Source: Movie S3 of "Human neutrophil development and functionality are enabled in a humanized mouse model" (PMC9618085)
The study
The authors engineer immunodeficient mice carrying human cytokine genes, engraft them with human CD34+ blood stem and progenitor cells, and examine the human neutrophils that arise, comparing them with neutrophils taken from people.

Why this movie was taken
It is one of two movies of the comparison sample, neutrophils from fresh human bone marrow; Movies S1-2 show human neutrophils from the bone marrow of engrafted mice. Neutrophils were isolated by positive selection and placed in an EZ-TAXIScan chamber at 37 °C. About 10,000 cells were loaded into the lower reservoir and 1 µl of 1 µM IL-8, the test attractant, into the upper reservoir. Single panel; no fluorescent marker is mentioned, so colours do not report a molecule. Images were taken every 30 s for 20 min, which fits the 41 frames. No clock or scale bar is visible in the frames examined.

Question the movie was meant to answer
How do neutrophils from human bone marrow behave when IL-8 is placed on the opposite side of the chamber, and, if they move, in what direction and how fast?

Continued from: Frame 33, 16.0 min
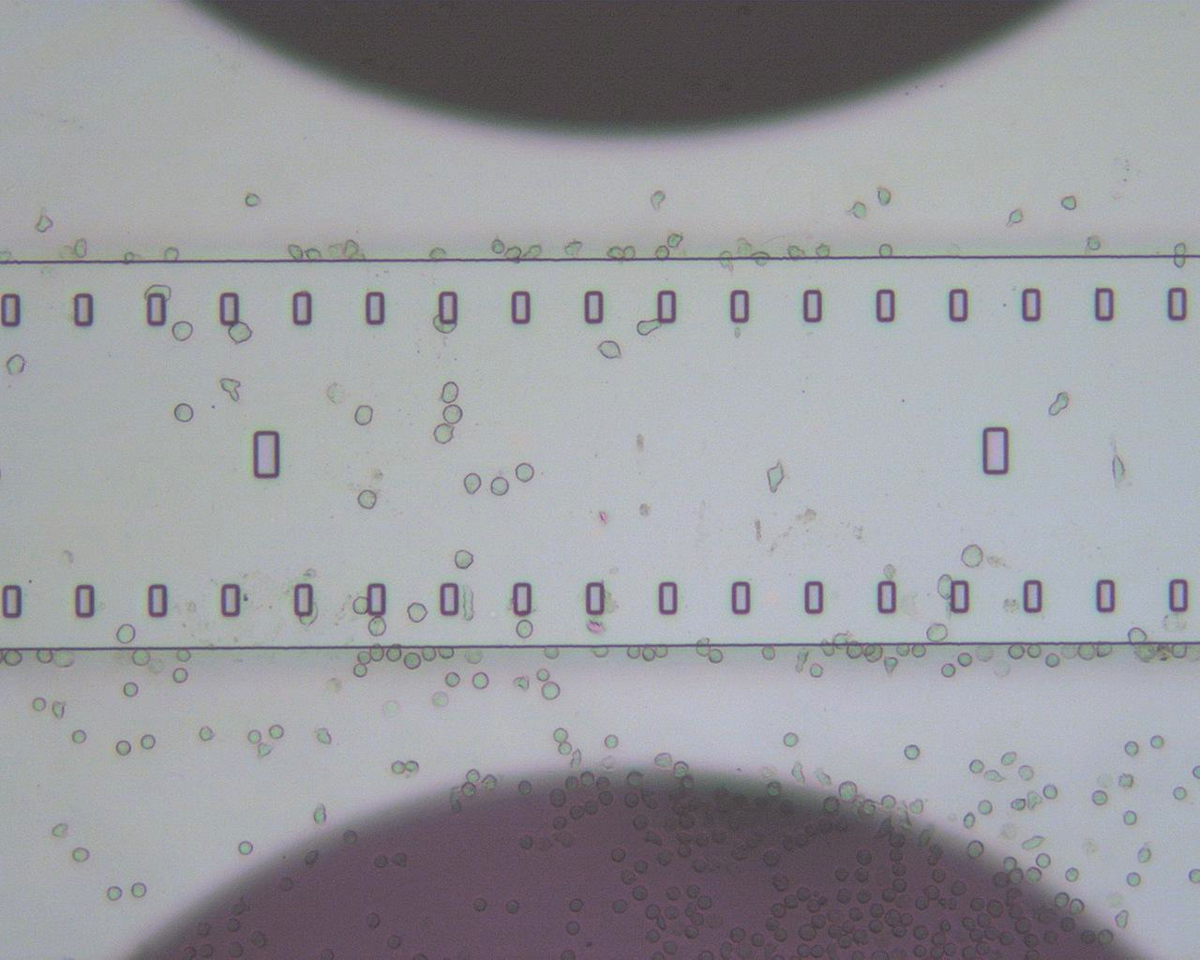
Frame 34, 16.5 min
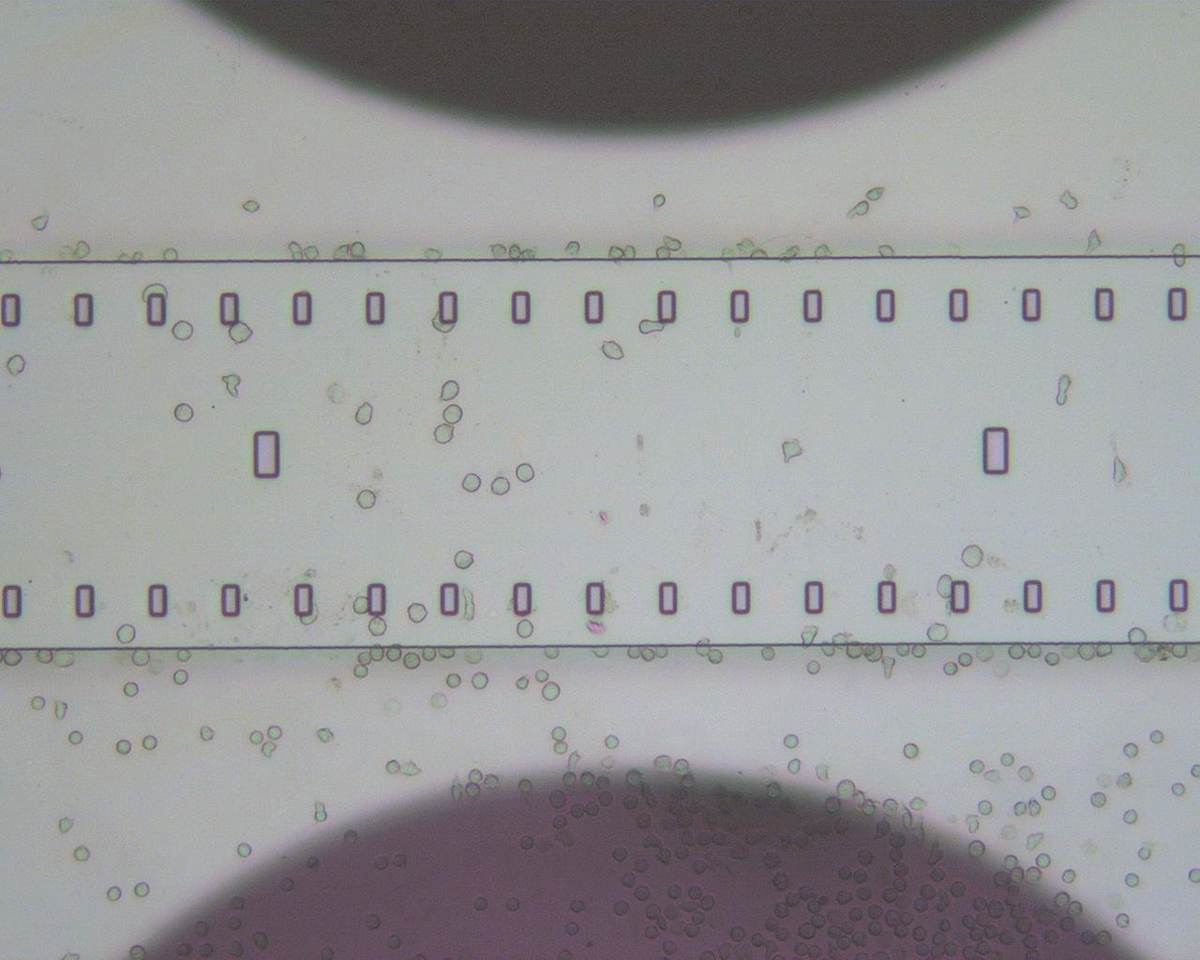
IL-8 is still recruiting neutrophils from the reservoir: another polarized cell, elongated just outside the near edge, crosses it and now forms a wedge on the terrace with its narrow end still at the edge. Round neighbours along the edge stay put, so entry probably depends on a cell polarizing first, as well as on the narrow gap. A nearby cell keeps its body by the edge and lengthens a tail back toward the reservoir, apparently polarized but not yet entering.

The late entrant speeds up, covering about one-and-a-half to two diameters in 30 s (30-40 µm/min at 10 µm per diameter) on a diagonal, while compacting into an angular shape, consistent with myosin II drawing in its rear. The slow cell beside the second large pillar straightens and gains just under a diameter, so its stall was again temporary, perhaps because one protrusion outcompeted the other.

Past the far edge, neutrophils mostly reshape or shift slightly. The loitering pair and the round cells barely move.

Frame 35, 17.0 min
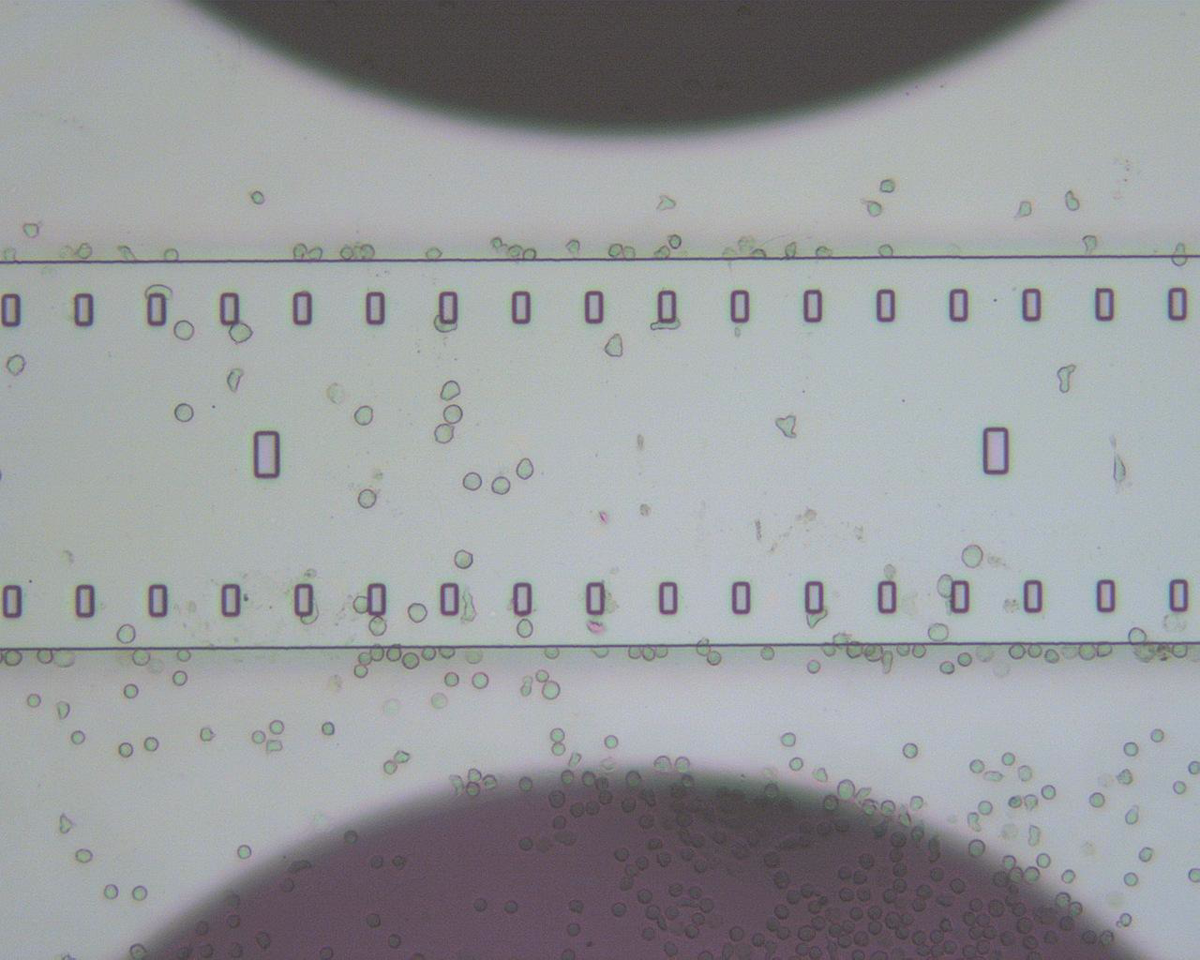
IL-8 still guides the late arrivals, each at a different stage of the crossing. The late entrant advances another one-and-a-half to two diameters in 30 s (30-40 µm/min at 10 µm per diameter). Its path is straighter than before, and it now has a broad front toward the far side and a narrow rear, so its diagonal run was again a temporary steering error.

The newest entrant leaves the near edge, advances a little over a diameter and comes to lie obliquely against a near-row pillar. Its rear is clear of the edge, probably through myosin II contraction. The tailed cell at that edge still has not entered, so polarization alone does not guarantee entry.

The slow cell gains just under a diameter and widens at its front. The loiterer at the far-row pillar spreads flat along its near face, while its partner points forward with little advance. Past the far edge, several cells round up or drift in different directions, again fitting weak guidance.

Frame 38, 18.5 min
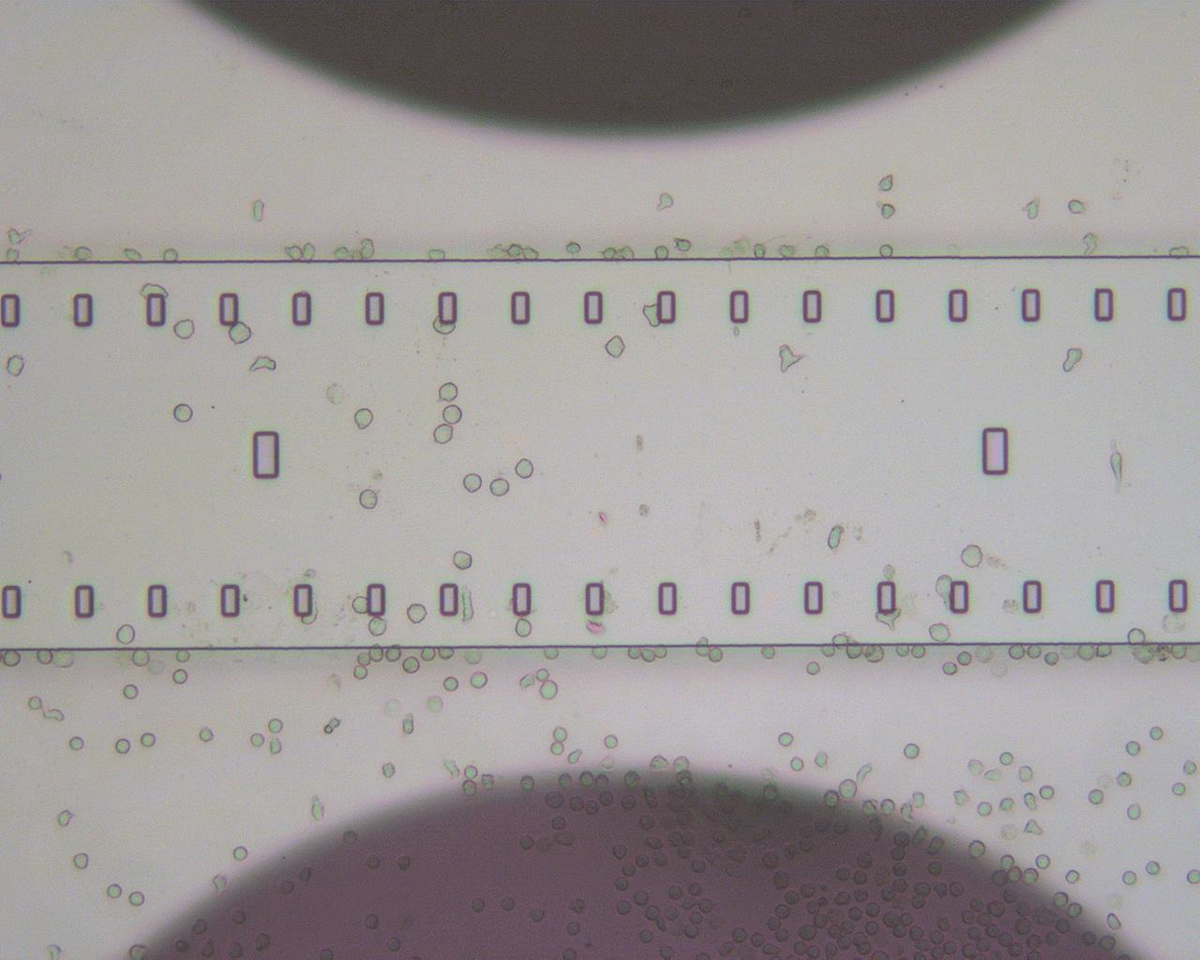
IL-8 recruitment is still running at 18.5 min, with followers arriving one at a time. The tailed cell at the near edge draws in its tail, crosses about a minute later and spreads against a near-row pillar. Its earlier failure to enter was therefore a delay, perhaps while it deformed to fit the gap. In the reservoir, an elongated cell leaves its neighbour and crawls about two diameters toward the terrace.

The entrant ahead of it slips past its pillar and advances four to five diameters in 1.5 min (about 30 µm/min at 10 µm per diameter), so contact redirected it only briefly. The late entrant covers about four, slower at first, and ends with a forked outline, perhaps from competing protrusions. The slow cell gains only about one diameter.

The loiterer peels off its far-row pillar and slides around one side, while its partner stretches, then rounds up without advancing. The misdirected cell near the other large pillar still creeps mainly sideways. Past the far edge, one cell drifts back toward it, consistent with weak guidance there.

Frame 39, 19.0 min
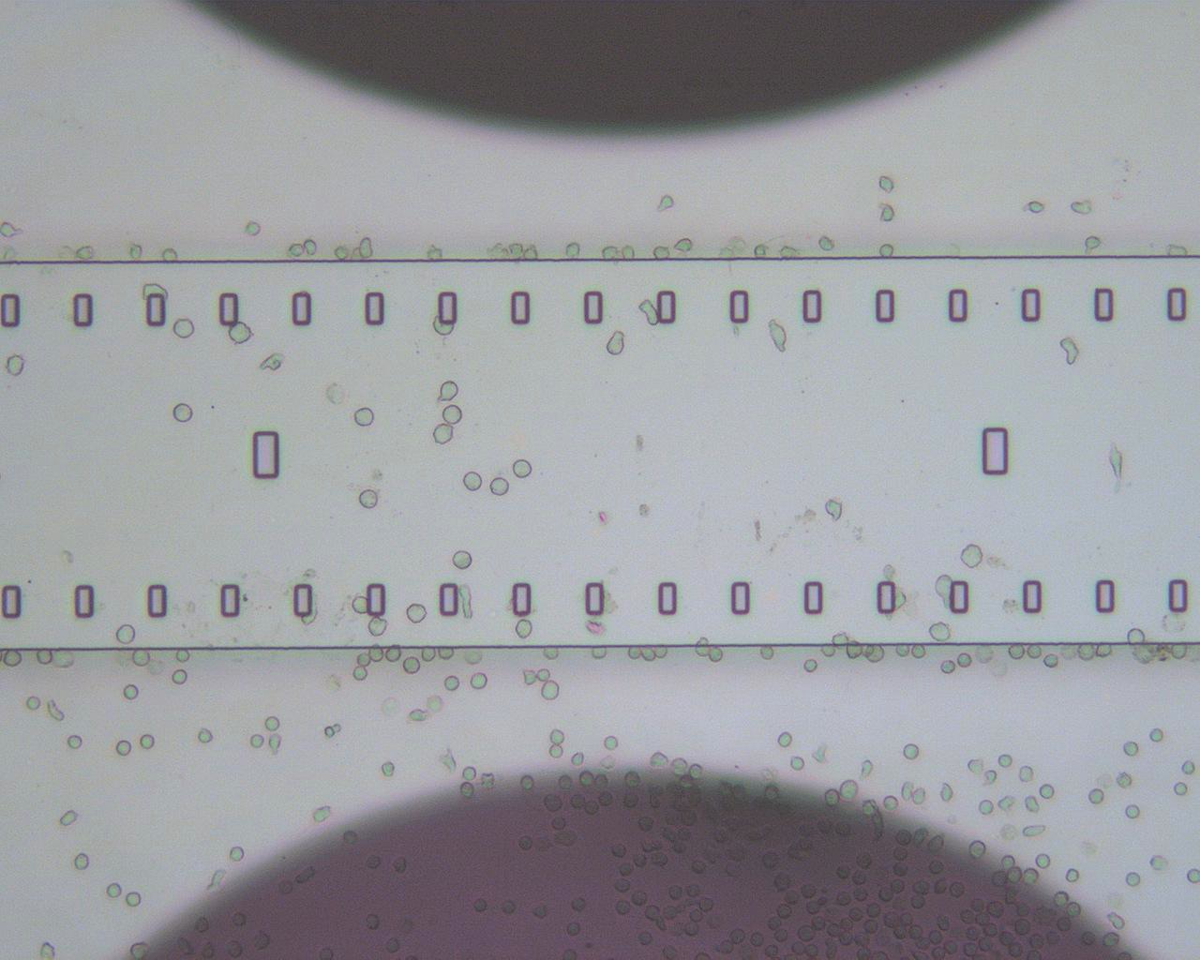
IL-8 keeps the followers moving toward the far side, and their shape changes show fronts being re-selected. The late entrant's forked outline resolves into one broad front with a narrow rear as it advances about one-and-a-half to two cell diameters in 30 s (30-40 µm/min at 10 µm per diameter). This supports competing protrusions, with one probably winning the actin assembly and the other withdrawn. The entrant behind it covers about two diameters while changing from elongated to compact, consistent with myosin II pulling in its rear.

The newest entrant slides from the near face of its pillar to the side, so contact again redirects rather than stops it. The slow cell bends and gains less than a diameter, while the misdirected cell still creeps sideways.

At the far row, the loiterer lengthens obliquely and its partner stretches again, both with little advance. Beyond the far edge, one cell retreats over a diameter and others round up or elongate sideways, again fitting weak guidance. Round terrace cells stay still, and no new entry is clear.

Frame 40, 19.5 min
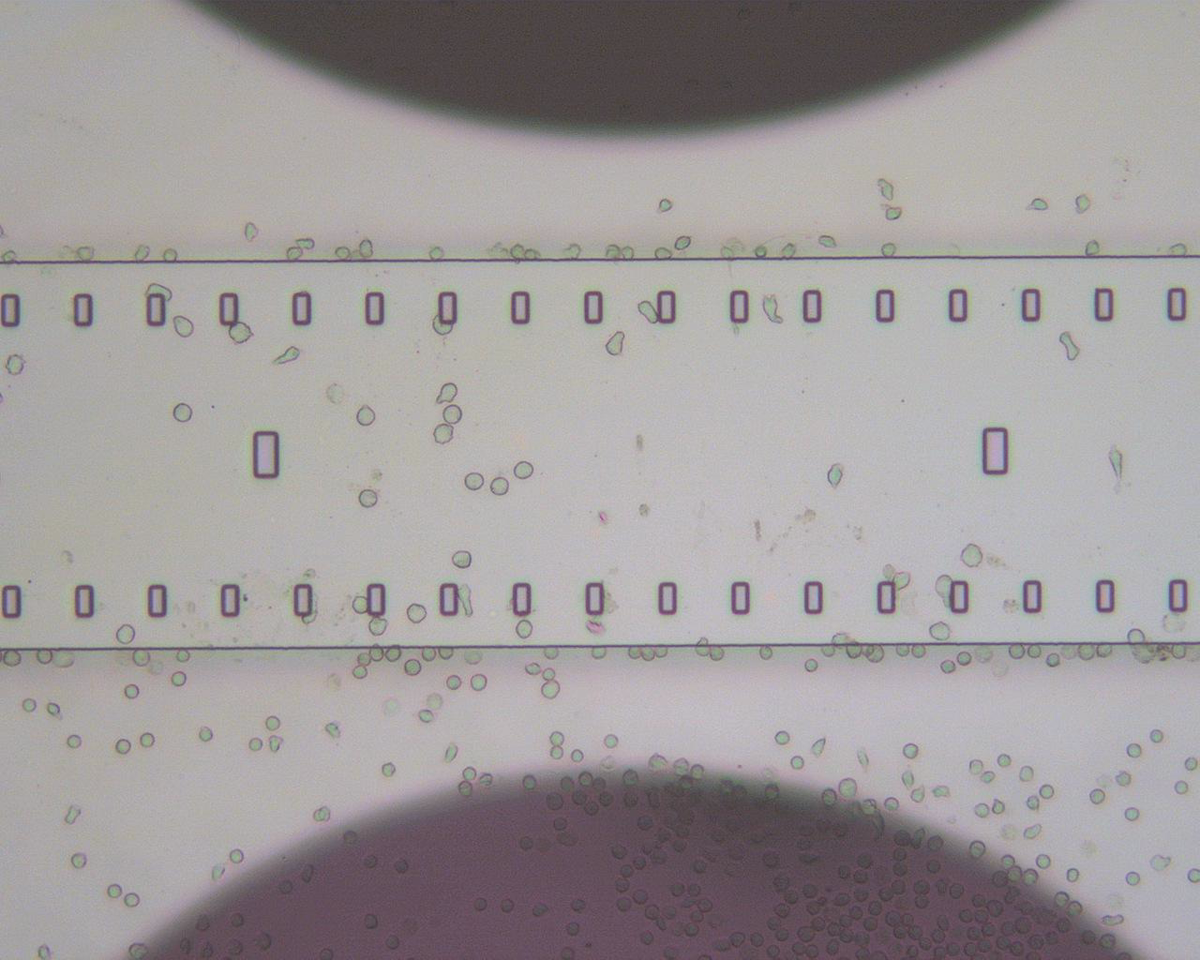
IL-8 still steers the followers this late, and pillars only bend their routes. The late entrant advances about one-and-a-half cell diameters and threads between two far-row pillars, its body bent and its tail curving behind. The entrant behind it covers about two diameters in 30 s (near 40 µm/min) and changes from compact to pointed, so its front has probably extended again after the rear contracted. The newest entrant frees itself from the side of its pillar, advances about a diameter and rounds up beyond it.

The slow cell straightens but gains little, so reshaping its front does not reliably give it traction. The misdirected cell elongates and creeps about a diameter, still mainly sideways. In a static mid-terrace trio, the cell nearest the far side becomes teardrop-shaped without moving. It has elongated and rounded in place before, so it can polarize and probably lacks traction or a stable front; its two neighbours, the large round cell and most others remain unchanged.

The loitering pair barely shifts. Past the far edge, cells reshape or drift slightly. No new entry is clear.

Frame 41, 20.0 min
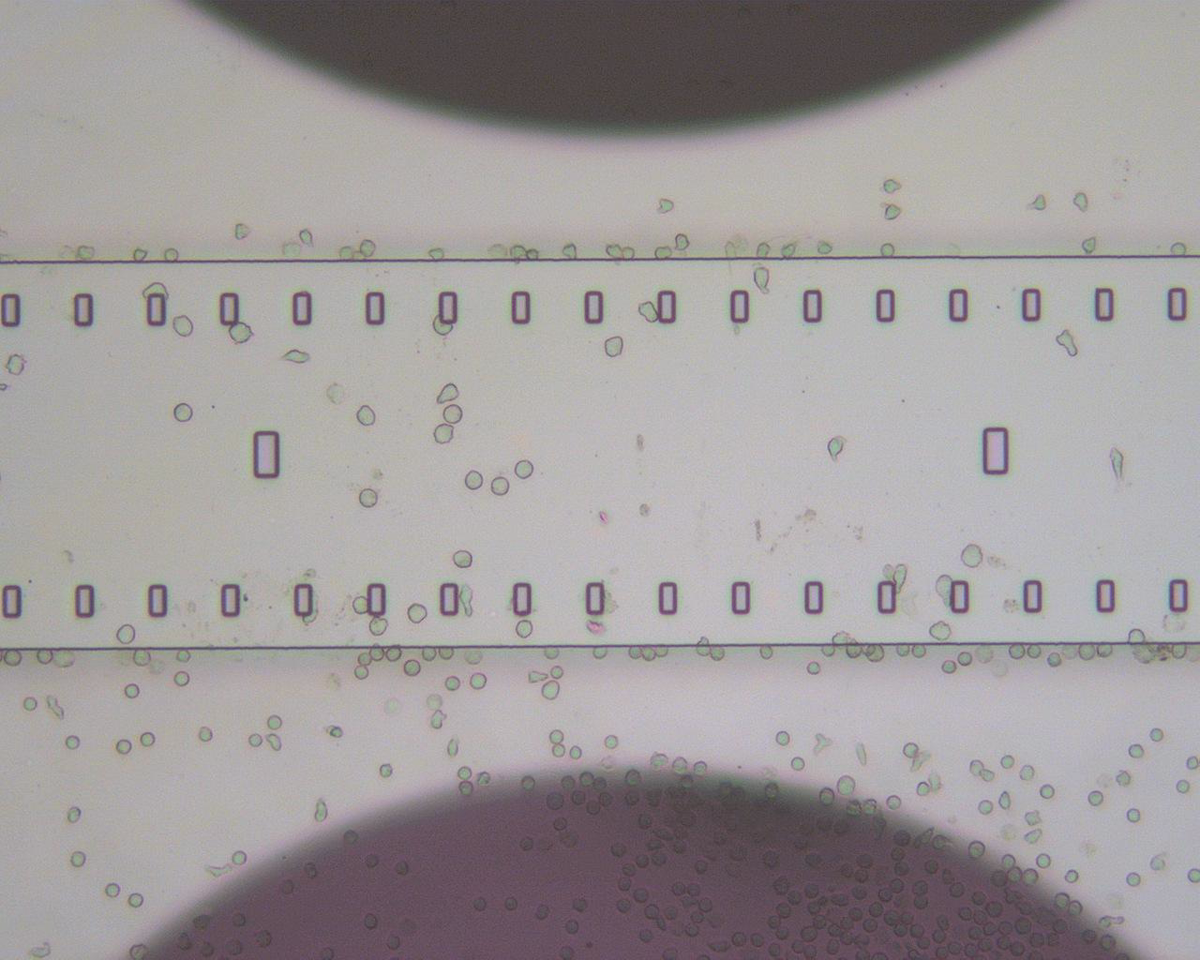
IL-8 is still guiding neutrophils when the recording ends. The late entrant clears the far pillar row and advances about two cell diameters in 30 s (near 40 µm/min), straightening toward the far edge with its tail trailing. The entrant behind it covers just under two diameters and keeps a broad front and narrow rear, so its polarity is well maintained.

The newest entrant elongates forward without advancing, again showing that polarization can precede crawling. The slow cell becomes three-lobed and gains almost nothing, which strengthens competing protrusions as the explanation. The loiterer and its partner become more compact without advancing, and the misdirected cell creeps under a diameter sideways.

Past the far edge, cells mostly reshape, and no new entry is clear. Over 20 min, the responsive cells have moved predominantly toward IL-8, typically at about 20-25 µm/min, the quickest usually at 30-40 and briefly above 50, while many reservoir and round terrace cells never joined, perhaps through immaturity, low receptor levels or, in the reservoir, the narrow entrance.

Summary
Neutrophils from human bone marrow crossed the terrace in one main wave, followed by a few late single cells. IL-8 from the far reservoir presumably acts through CXCR1/2 to bias actin assembly toward the source, while myosin II retracts the rear; the movie shows the resulting fronts and tails, not the molecules. At 0 min most cells were round and only a minority had reached the terrace. By 1.5-5.5 min many of these were polarized and crossing, and single cells kept entering behind them. From 5.5 to 8.5 min they slowed at the far pillar row, then cleared it in groups, and by 11.0 min cells lined the far edge while the terrace had largely emptied. New cells then entered singly, early in the 11.5-14.0 min interval, at 16.5 min and by 18.5 min; two were still advancing at 20.0 min. Pillars redirected cells without abolishing their heading, and lapsed polarity sometimes recovered. Many reservoir and round terrace cells never joined.

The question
Partly answered. Motile neutrophils moved toward IL-8: all of about forty terrace paths longer than 40 µm ended nearer the source, with a median directness (forward gain over path length) of about 0.85. Their median speed was about 22 µm/min; the quickest sustained 30-40 µm/min, with one burst near 55. These values take the terrace as 260 µm from edge to edge, the published length for this chamber type [PMC5374612], and favour cells that could be followed. The second movie of the same kind of sample gave similar values (about 0.8 and 25 µm/min). Stationary neighbours and opposite drifts argue against bulk flow, and persistent headings argue against random crawling. Still, without a control lacking IL-8 or with uniform IL-8, chemotaxis is well supported but not proven. The caution matters, because blood neutrophils in microfluidic mazes responded to IL-8 with slow, poorly directed exploration [PMC5789854]. The responding fraction was not measured.

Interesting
Response is heterogeneous. Round terrace cells stay still beside crawling ones, and the two elongated cells flanking a round cell at 5.5 min have both rounded by 11.0 min; one points again briefly, but neither leaves, and both are round at 20.0 min. Immaturity, low CXCR2 or lost polarity could explain this. The heterogeneity is clear, its cause unknown. Live CXCR2, CD10 and viability staining during tracking would test it.

Neutrophils slow and lose direction past the far edge, from 3.0 min onward, with a typical net drift of only about 2 µm/min. Lost confinement, a flatter gradient or desensitization are possible; CXCR2 is known to be internalized at high chemokine levels [PMC9748722], but slowing soon after exit favours the first two. I am confident of the slowing, not its cause. A fluorescent tracer for the gradient, different chamber depths and a receptor internalization assay could separate them.

One cell advances at only about 10 µm/min from 8.5 min, bending repeatedly and becoming three-lobed at 20.0 min, perhaps because protrusions compete. This rests mainly on one cell, so confidence is low to moderate. Imaging F-actin and myosin II, with mild Rac or ROCK inhibition, would test it.

